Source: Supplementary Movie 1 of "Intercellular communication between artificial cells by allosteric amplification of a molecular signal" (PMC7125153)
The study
The authors build two populations of giant unilamellar lipid vesicles (GUVs), with no living cells. Senders contain apyrase, which can convert ATP to AMP. Receivers contain a three-enzyme cascade (glycogen phosphorylase b, phosphoglucomutase, glucose-6-phosphate dehydrogenase) whose output is fluorescent NADH. Alpha-haemolysin is added to form membrane pores that small molecules can cross.

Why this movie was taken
To test signalling over distance. A 5 mm long channel was loaded with Receivers throughout and a cluster of Senders at one end (green, left in the frames), and ATP was supplied as the trigger. Green: Sender membranes (carboxyfluorescein lipid). Red: Receiver membranes (Lissamine Rhodamine B lipid). Cyan: NADH. Confocal time-lapse, NADH by two-photon excitation; overlapping images were stitched by hand into one long strip. The methods give 20-40 min between images in general; the times of these six frames are not given. Scale bar 50 µm. The paper does not identify the bright cyan rod-like object near the left.

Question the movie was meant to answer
Does NADH fluorescence in the Receivers change after the trigger, and if so, where along the channel and when?

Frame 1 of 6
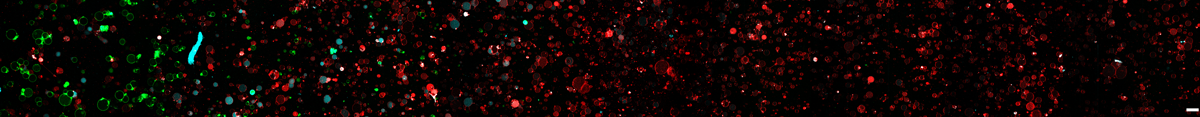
This is a two-population signalling system built from lipid vesicles, in which Senders make a messenger and Receivers amplify and report it. ATP should enter Senders through α-haemolysin pores, where apyrase strips it to AMP. AMP is small enough to leave by the same pores and diffuse to Receivers, while the enzymes stay trapped. From other work, AMP allosterically activates glycogen phosphorylase b, which releases glucose-1-phosphate from glycogen; phosphoglucomutase converts this to glucose-6-phosphate, whose oxidation by the dehydrogenase reduces NAD⁺ to NADH. The experiment asks how far and how fast a messenger made at one end activates Receivers along 5 mm; free diffusion over that length should take hours.

Senders cluster at one end, with Receivers among them and along the whole channel. The system is not uniformly off: scattered vesicles among and near the Senders, thinning out by roughly mid-channel, already hold NADH-channel signal in their lumens, whereas distant Receivers are almost all dark. In the close-up, filled lumens lie near silent Receivers, and most Sender lumens are empty. Uneven enzyme loading or pore insertion probably explains this patchiness. With no time given, early AMP response and background signal cannot be separated. The bright rod is unidentified and should not be counted as a response.

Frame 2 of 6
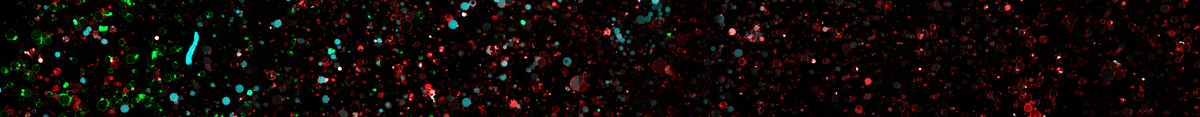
Receivers near the Senders are now running their cascade faster than NADH is lost. The same lumens that were faint before are much brighter beside the Senders, including a small vesicle touching a Sender. This revises my earlier caution: much of that faint signal was probably an early response rather than fixed background. Part of the gain could be focus, since some Sender discs now appear as rings, but a brighter NADH signal in so many lumens fits synthesis better. NADH can probably leak through the pores, so full lumens suggest production outpaces escape.

Activated Receivers now reach to just past mid-channel, well beyond the Sender cluster, while the far end stays almost dark. That gradient fits AMP spreading from its source, though without times its speed cannot be tested. Sender lumens remain empty, as expected without the cascade. Several membrane-filled Receivers stay silent beside bright ones, perhaps because they hold little enzyme or lack pores.

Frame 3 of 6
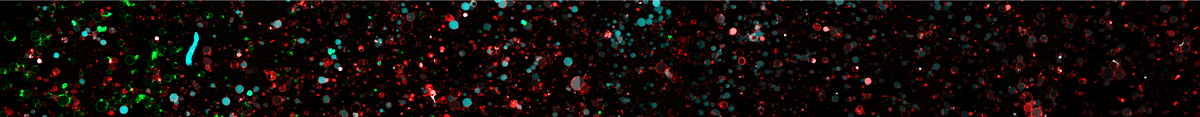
Receivers beyond mid-channel are now running their cascade faster than they lose NADH, while those that answered first beside the Senders have largely levelled off. From mid-channel to about two-thirds along, typical lumen signal more than doubles and most lumens gain; weaker filling reaches the far third. A plateau near the source with later gains farther away is what AMP diffusing from the Senders would produce, although slower cascades in distant vesicles could contribute.

The plateau is an average over vesicles that differ. Among the Senders some bright lumens hold their NADH signal, but one falls by about a quarter and the small vesicle touching a Sender by about a third. In those two, leakage through the pores, bleaching or focus now outweighs synthesis; in the steady ones synthesis and loss may balance, or NAD⁺ or glycogen may be running down. At the edge of the Sender cluster the NADH image looks like the previous one used again, so that stretch says nothing about a plateau.

A large Receiver with internal membranes against a Sender stays dark, but some dim Receivers, including one beside Senders, have begun to fill. Missing enzyme or pores could explain the first, and slow cascades or few pores the others. Receiver membranes look brighter near the Senders without matching NADH gains, so that is probably an imaging difference.

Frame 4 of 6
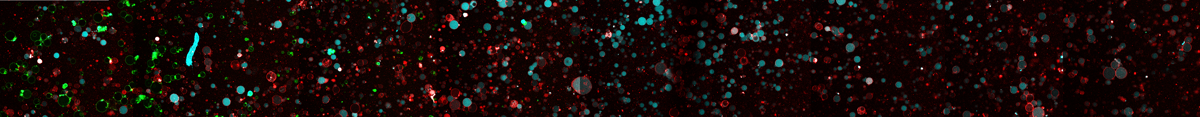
The active zone has moved down the channel: Receivers roughly three-quarters of the way along are now making NADH faster than they lose it, and the far end has joined in more weakly. Lumens that were weakly filled brighten clearly while their rhodamine-labelled membranes look dimmer, and NADH signal in the farthest lumens about doubles, though they remain the faintest. Near the Senders there is little further rise, and many of the first lumens to fill there and toward mid-channel have begun to lose signal, so a general gain in brightness is unlikely. This lag with distance supports AMP diffusing from the Sender end, though supplied ATP or slow AMP-independent turnover could contribute without a Sender-free control.

Neighbours still differ. One large, nearly dark Receiver fills strongly while the vesicle touching it loses most of its signal. Focus may have shifted between them, or the smaller one may have leaked; one frame cannot decide. An empty Receiver beside a bright aggregate stays dark, so that spot is probably not a response. Between the Senders and mid-channel, over a third of the Receivers that had lagged now gain NADH signal too, probably because their cascades are slow.

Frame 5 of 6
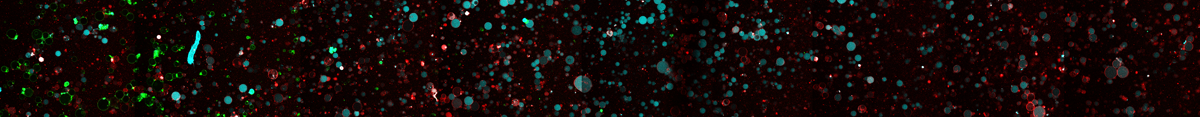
A second, slower group of Receivers is switching on in ground the signal had already crossed. Between the Sender cluster and mid-channel, more than half of the Receivers that had been dark or dim when the first lumens lit up now gain NADH signal, although Receivers farther down the channel filled before them. Shortage of AMP therefore does not easily explain their delay; probably they hold little enzyme or few pores, so their cascades run slowly. Vesicles keep the same neighbours, so these Receivers fill in place.

The early responders are past their peak. Most bright lumens between the Senders and mid-channel dim a little, and typical signal just beyond mid-channel also slips. Losing NADH while neighbours gain it rules out a simple change in overall brightness, and suggests that synthesis is slowing as NAD⁺ or glycogen runs down while NADH leaks out; bleaching or focus could add to the fall.

Just outside the Sender cluster, a large weakly filled Receiver becomes slightly richer in NADH signal as its rhodamine signal falls, so part of that shift may be focus. The Receiver packed with internal membranes still has dark compartments despite touching a Sender. The far fifth of the channel appears to be the previous image shown again, so this frame cannot say whether the response advanced there.

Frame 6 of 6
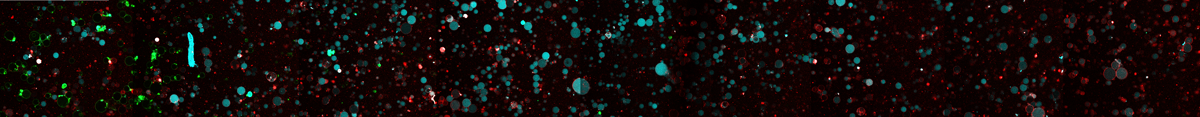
The Receivers have not settled to a common steady output: late ones are still filling while early ones lose NADH. From the edge of the Sender cluster to mid-channel many more lumens now carry clear signal, and most Receivers there that were still dark two images ago have lit up. The first lumens to fill in the same stretch keep fading, and just beyond mid-channel about a third of lumens drop and hardly any rise. This fits each vesicle passing through its own rise and fall, with synthesis slowing as NAD⁺ or glycogen runs down while NADH leaks; bleaching or focus could contribute, especially as membranes dim in the same frame. Sender membranes dim too, which says nothing about apyrase activity; their lumens remain empty.

Near the far end no clear new advance appears. Two stretches, one about three-quarters along and the other at the very end, seem to be earlier images used again, so their lack of change is not evidence of a plateau.

One caution on my earlier gradient: a large mid-channel Receiver is split by an abrupt brightness step where images join, so comparing brightness between places is less secure than following one place over time.

Overall, NADH rose first near the Senders and later farther out, as expected if AMP diffuses from them, with slow Receivers filling behind the front. The rod swings by about 20° among vesicles that keep their arrangement, so it is loose, and it remains unidentified.

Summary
Two vesicle populations form a relay. Senders should admit ATP through α-haemolysin pores and apyrase should convert it to AMP. AMP can then diffuse to Receivers, where it activates trapped glycogen phosphorylase b, and the cascade ends in NADH. The movie reports only NADH, so the earlier steps are inferred from the design.

In frame 1, scattered Receivers among and near the Senders already held weak NADH signal, thinning out by about mid-channel. By frame 2 these had brightened strongly and the active zone passed mid-channel. In frames 3 and 4 Receivers beyond mid-channel filled, then those three-quarters along, with a weaker rise at the far end in frame 4. In frames 5 and 6 a slower group of Receivers between the Senders and mid-channel filled behind the front, while many early responders there and just past mid-channel lost signal. Vesicles largely kept their neighbours, so the response spread without the vesicles migrating. Frame times are not given; at the usual 20-40 min spacing, six consecutive images would span about 1.7-3.3 h, but some stretches repeat an earlier image, so the frames are not a fresh record everywhere.

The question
NADH fluorescence does change, and the movie answers where clearly but when only in order. It rises first near the Senders (frames 1 to 2), then beyond mid-channel (frames 2 to 4) and weakly at the far end (frames 3 to 4). Later change is mostly behind the front: slow Receivers in the Sender half fill (frames 4 to 6) as early ones fade. The far fifth is unchanged from frame 4 to 5 because the same image appears again, and the very end is the same through frame 6, so the movie cannot show whether the response there had stopped. This order fits AMP diffusing from the Senders. The answer is partial on cause and speed. Frame 1 is not a silent baseline, there are no times, and the movie has no Sender-free or ATP-free control. Hand-stitched joins make brightness comparisons between places less secure.

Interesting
1. Many Receivers that look silent are slow. Of the tracked lumens between the Senders and mid-channel that were still dark in frame 4, about 70% (30 of 42) were lit by frame 6, after Receivers farther away had filled. AMP supply is therefore unlikely to set their timing. In the paper's companion movie with AMP supplied directly, Receivers in one field also fill over many frames. Uneven loading is plausible: protein encapsulation per vesicle ranged from 2.4 to 41% in other GUVs (PMC10127275). I am fairly confident of the delay, less so of the cause, since focus may add to it. Labelled enzyme and a pore-permeable dye would separate loading from pores.

2. One large Receiver packed with internal membranes keeps dark compartments beside a Sender through frame 6. Its compartments may hold no enzyme or lie behind membranes without pores. Confidence is low from one vesicle; a dye that enters through pores would show which compartments are reached.

3. Early bright lumens lose NADH signal while neighbours gain: those between the Senders and mid-channel fall by roughly 40% from frame 2 to 6. Companion movies of the Sender-Receiver system also show NADH peaking and then falling. Substrate exhaustion with leakage through the pores is my preferred reading, but two-photon bleaching is possible. Imaging some vesicles rarely and others often, then adding fresh NAD⁺, would separate these.

